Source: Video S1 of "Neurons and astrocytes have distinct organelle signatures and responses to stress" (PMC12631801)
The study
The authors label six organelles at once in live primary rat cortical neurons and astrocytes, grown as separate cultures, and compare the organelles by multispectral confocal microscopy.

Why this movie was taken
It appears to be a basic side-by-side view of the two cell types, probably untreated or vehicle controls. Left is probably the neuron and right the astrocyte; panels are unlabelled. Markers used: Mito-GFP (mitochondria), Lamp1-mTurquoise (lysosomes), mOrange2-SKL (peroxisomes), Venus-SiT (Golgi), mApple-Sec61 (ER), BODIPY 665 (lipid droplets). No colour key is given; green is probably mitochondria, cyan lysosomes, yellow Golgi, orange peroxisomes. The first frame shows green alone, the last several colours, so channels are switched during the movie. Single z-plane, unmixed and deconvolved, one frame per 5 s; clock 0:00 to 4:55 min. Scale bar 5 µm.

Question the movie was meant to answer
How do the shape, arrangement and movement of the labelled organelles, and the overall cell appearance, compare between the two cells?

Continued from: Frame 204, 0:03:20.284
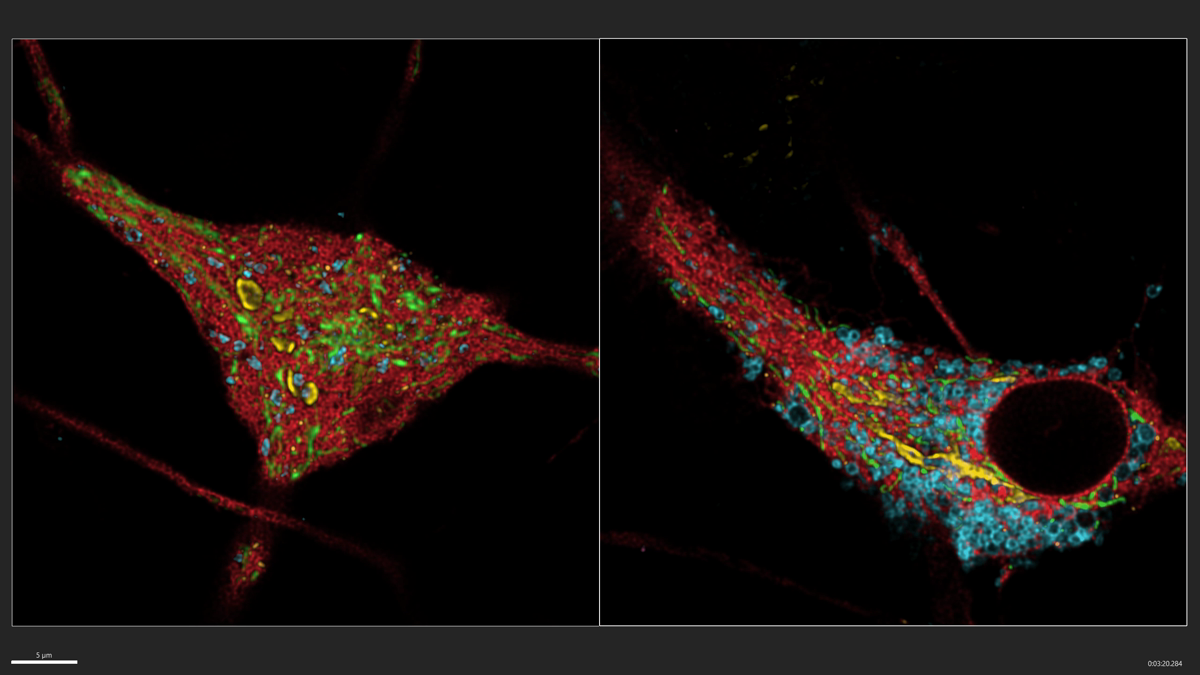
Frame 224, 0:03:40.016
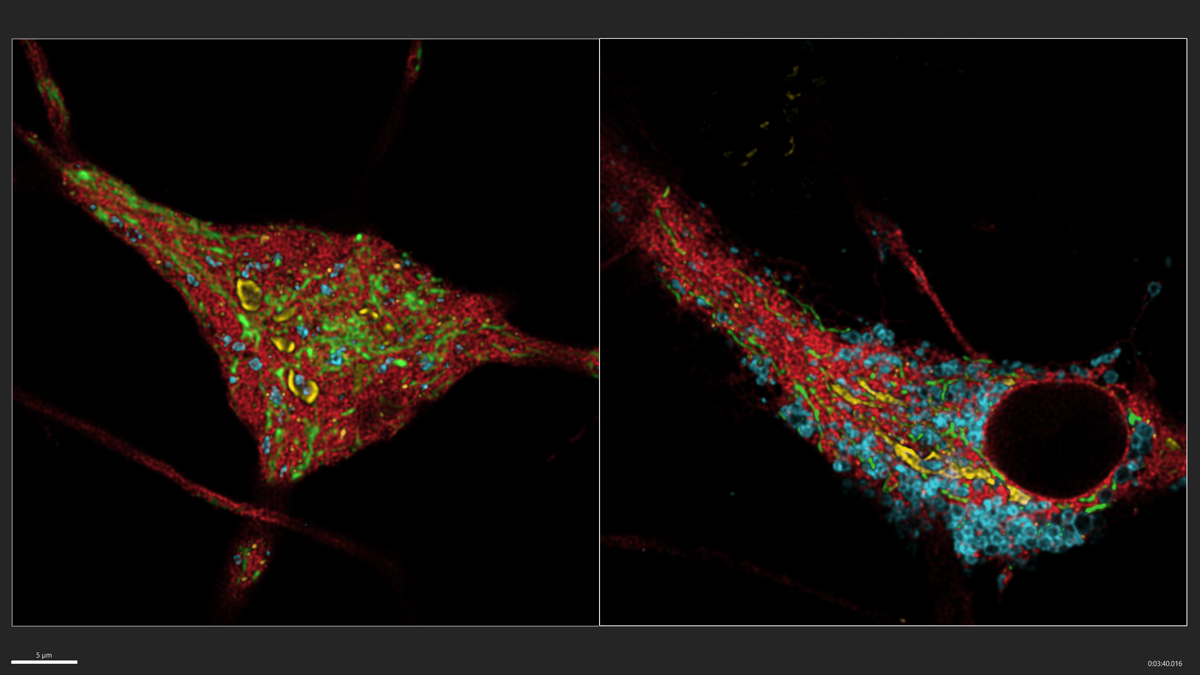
The astrocyte's lower Golgi ribbon narrows where it approaches the nucleus. A neck near its end becomes beaded within about ten seconds and opens into a small gap by the end, leaving the terminal piece beside the nucleus apparently detached, while the stretch before the neck also dims by about a quarter. The terminal piece keeps its brightness, so a uniform loss of signal does not explain this. A tilt that lifts the thin neck out of the plane is likeliest, though local remodelling remains possible; ER signal may also hide parts of the ribbon.

The large lysosomal ring keeps its dark lumen longer, then shrinks in outline among smaller rings. At the far rim of the nucleus, lysosomes line up in a short chain pointing out along the thin ER thread, perhaps drawn along its microtubules. The lone lysosome far out on that thread stays within about 2 µm of where it was first seen, probably tethered or confined. The packed lysosomes keep their territory below the nucleus.

The neuron's mitochondria dim slightly around 3:25 and recover within about ten seconds. Its Golgi cup again reads as one open cup, and the ER-poor patch beside it remains.

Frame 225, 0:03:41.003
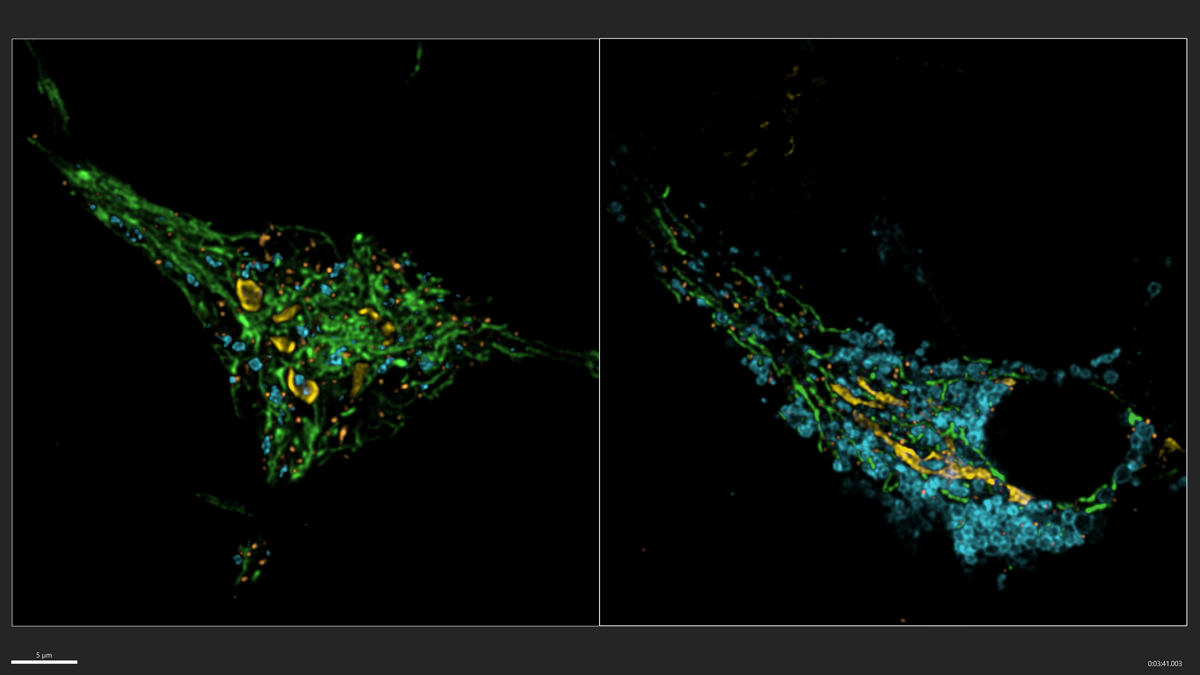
Nothing has moved, because this is the same 5-second time point as before; only the ER channel has been switched off, which shows how much the ER overlay was hiding. The neuron's mitochondria again form continuous bundles and a dense mesh, and many peroxisomes reappear between them, so their sparse look under the ER signal was not organelle loss. A Golgi bar beside the open cup, barely visible before, is clear again, while lysosomes still sit in the cup's hollow.

The astrocyte's lower Golgi ribbon now reads as one long, continuous piece for most of its length, so some of its broken look came from ER signal covering it. The narrow gap before the terminal piece beside the nucleus is still there, so that break is a real feature of this plane. Mitochondrial rods also look longer along the main process. Lysosomes and a few mitochondria still outline the nucleus without its envelope signal.

Fine, faint mitochondria cross the neuron's ER-poor patch, which suits thin cytoplasm above or below a nuclear edge, though it does not prove one.

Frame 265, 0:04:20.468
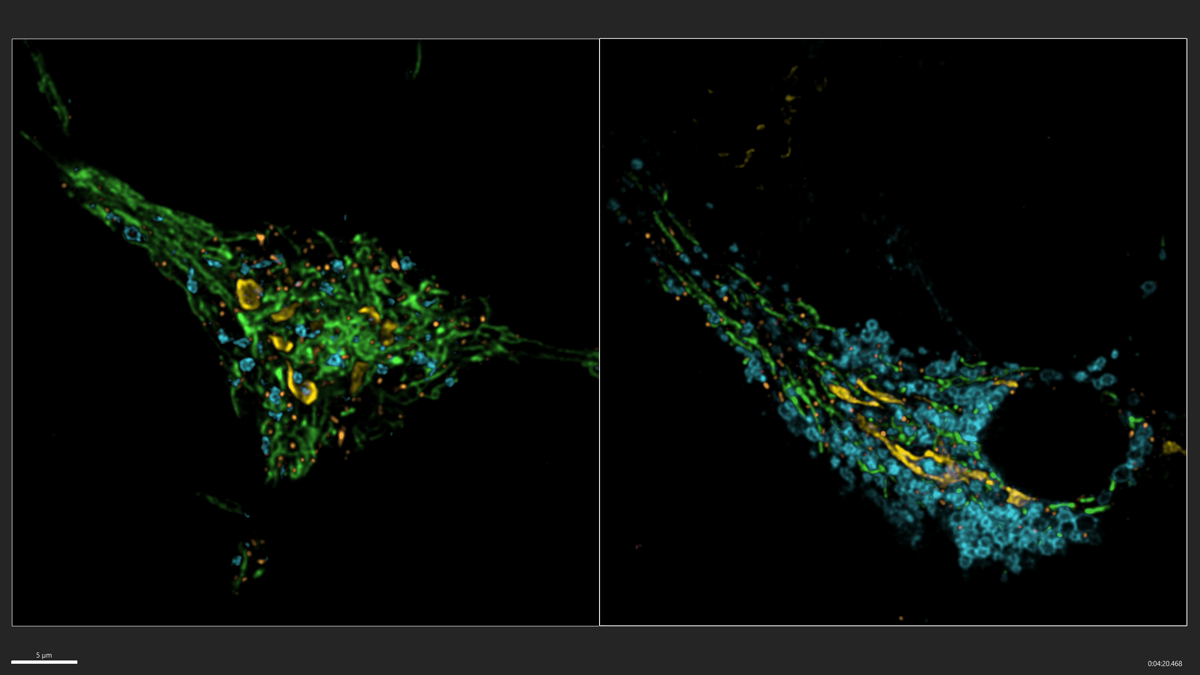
Both cells keep their organelle layout over these 39 seconds while smaller organelles reshuffle locally, even with the ER overlay gone. The astrocyte's large lysosomal ring reopens on the lower margin within about six seconds, with a smaller ring now against it, persists for roughly 25, then dims. This repeated appearance near one site further favours a confined compartment moving through the plane.

The neck of the lower Golgi ribbon closes and reopens beside the nucleus, and around 4:10 a thin Golgi strand spans from the upper ribbon to the lower one. By the end the stretch before the neck has lost about a quarter of its signal. With the ER hidden, overlay cannot explain this, so a tilt is likely, though tubules forming and retracting between ribbons are possible. Mitochondria beneath the ribbons curl into hooks that later disappear, and the rod along the nuclear edge shortens or leaves the plane.

In the neuron, an arching mitochondrial tubule along the upper edge loses its middle within about 15 seconds, leaving a blunt-ended piece that stays. This could be division, or the middle leaving the plane. Lysosomes change neighbours around the Golgi cup, while the cup and main bundles stay put.

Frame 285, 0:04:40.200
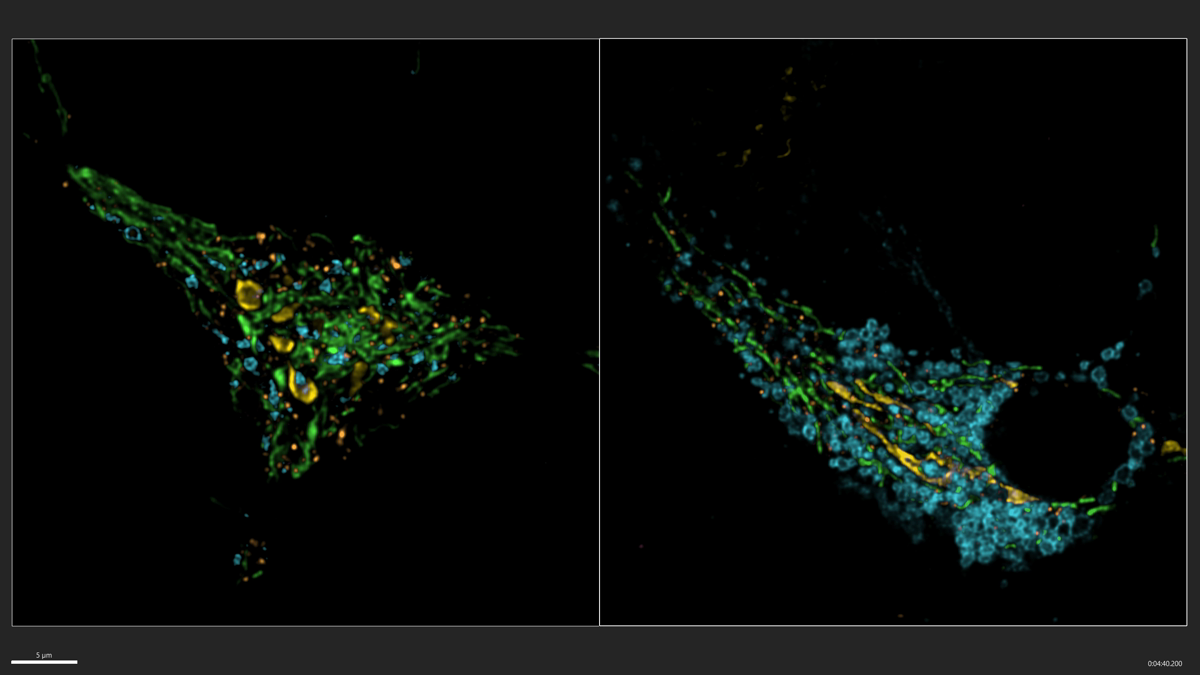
The neuron's mitochondria look sparser, but probably not because the network has broken down. The bundles hold their course, then fade over about ten seconds, to roughly 80% of their signal by 4:35 and 65% by 4:40. Fine tubules drop out across the cell body and the thin process nearly empties, while bright bundles lose least. This repeats the passing dimming seen near 0:40. Transport could not clear so many places together, and fragmentation should leave scattered pieces. The Golgi pieces, lysosomes and peroxisomes keep their positions and signal, which argues against a depth shift and for a drop in the mitochondrial signal itself, technical or through GFP's environment. A loss of membrane potential is not testable here, because Mito-GFP does not report it directly.

The astrocyte's mitochondria show no matching loss. Its lower Golgi ribbon, however, dims sharply within the first five seconds in the stretch before the neck, to about two thirds, and stays faint, while the terminal piece beside the nucleus is unchanged. Local tilt or remodelling fits that better than bleaching. Lysosomes keep their territory, and a short mitochondrion beyond the lone lysosomes on the thin thread comes further into view.

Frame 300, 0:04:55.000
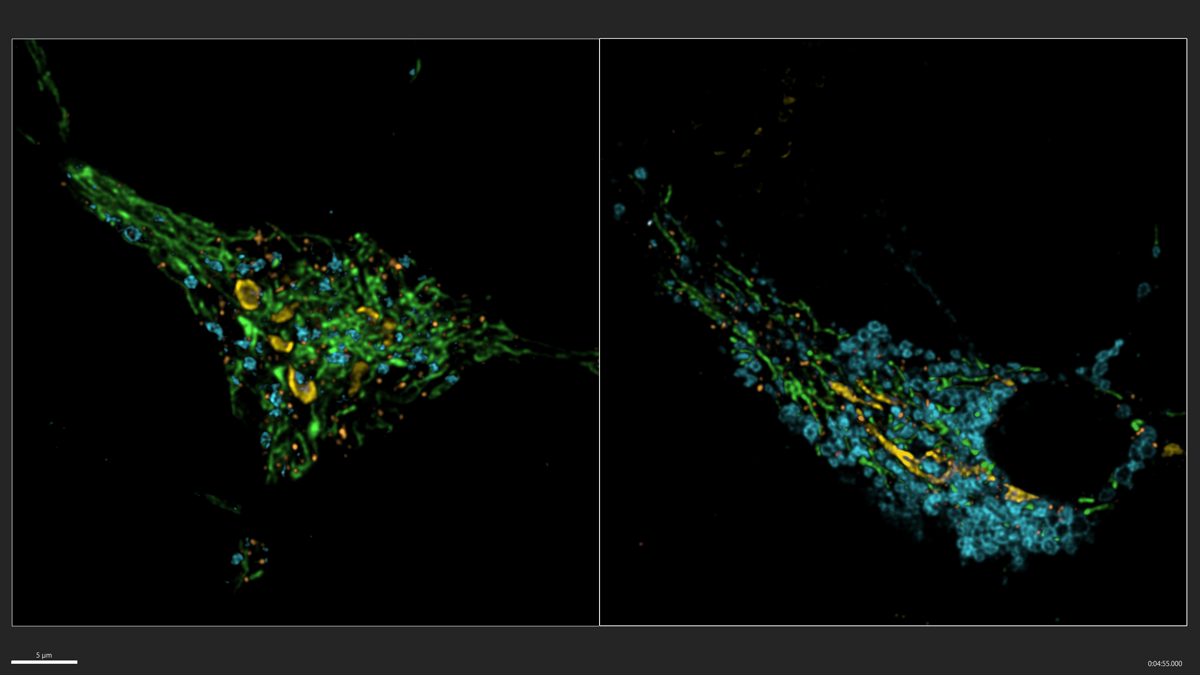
The neuron's mitochondrial network was intact all along. Its sparse look lasts about five more seconds, then over the next ten the bundles thicken, fine tubules reappear across the cell body and the thin process regains a faint strand, reaching nearly the earlier signal. Regrowth or transport could not restore so many places in their former layout so fast. The Golgi, whose outline and brightness hardly change, argues against a depth change, so a passing drop in mitochondrial signal remains the best explanation. The arching tubule along the upper edge reads as continuous again, so its break was either out-of-plane or a division since repaired by fusion.

The astrocyte keeps its lysosome territory, with the large ring still near its site on the lower margin but dimmer than before. Beyond the nucleus the chain of lysosomes stretches a little further toward the thin thread. The lower Golgi ribbon stays faint before its neck and has not recovered.

Over the five minutes, the neuron's dense mitochondria and compact Golgi contrast with the astrocyte's sparser rods, long Golgi ribbons and packed lysosomes. Both maintain their layout through local motion; lipid droplets were not clearly identified.

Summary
The probable neuron and astrocyte each keep a stable organelle layout for five minutes while smaller organelles shift within it. Channels are switched on in turn: mitochondria at 0:00, peroxisomes at 0:21, Golgi at 0:46, lysosomes at 1:11, and ER from 2:01 until it is switched off at 3:41. Mitochondria bend and realign, lysosomes jostle and swap neighbours, and peroxisomes move mostly locally. The neuron's Golgi pieces stay put; the astrocyte's ribbons keep their course, but the lower one narrows and gaps near the nucleus from about 3:30 and is fainter there from 4:25, by tilt or local remodelling. The ER forms a continuous network through both cells and outlines the astrocyte's nucleus.

A large lysosomal ring about 2 µm across, present on the astrocyte's margin from 1:11, is lost near 2:40 and returns by 2:51, which favours a confined compartment crossing the imaging plane over exocytosis. The neuron's mitochondria dim across the whole cell around 0:40 and again around 4:40, each time regaining their former layout, so the network did not break down. Neither cell shows wholesale fragmentation or net redistribution, as expected without stress.

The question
The movie answers this partly. Shape and arrangement differ clearly. The neuron has dense, bundled mitochondria, separate curved Golgi pieces, scattered lysosomes and a fine ER mesh filling its compact body. The elongated astrocyte has sparser mitochondrial rods, long Golgi ribbons and tightly packed lysosomes (1:11, 2:01, 3:41). Peroxisomes are scattered puncta in both. Movement is mostly local in both. The astrocyte's mitochondrial and Golgi patterns change more in ten seconds than the neuron's, but its lysosome pattern does not; neuronal mitochondrial crowding and dense astrocyte lysosome packing can both hide small movements. One cell of each type, a single plane and 5 s sampling cannot establish cell-type averages, speeds or contacts. Lipid droplets were not clearly identified, and the cell identities are inferred.

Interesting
First, the astrocyte's lysosomes hold a packed territory below the nucleus where little ER shows (2:01, 4:55). This could be a specialised degradative or storage region, or Lamp1 overexpression enlarging late endosomes. The packing is clear, its cause uncertain. Staining endogenous Lamp1 in untransfected cells, with a cathepsin activity probe, would separate these.

Second, the neuron's Golgi forms thick cups, with lysosomes in the hollow of one for minutes (1:50 to 4:55). These could be separate stacks or slices of one curved ribbon, and the lysosomes could be exchanging cargo or just nearby. I am moderately sure of the cup shape and unsure of any link. Volume imaging, photobleaching of one cup and electron microscopy would test this.

Third, the neuron's mitochondria dim by about a third or more and recover within half a minute, twice (lowest near 0:40 and 4:40), while other organelles shown at the time hold their place and signal. That argues against a focus shift. An imaging or channel-separation artefact is possible; a matrix pH change could also dim GFP, but the matrix is normally mildly alkaline [PMC9658282], so ordinary GFP would probably need a large acidification. I am confident of the dimming, not the cause. Fast z-stacks with a pH-insensitive mitochondrial marker and a pH sensor would tell.

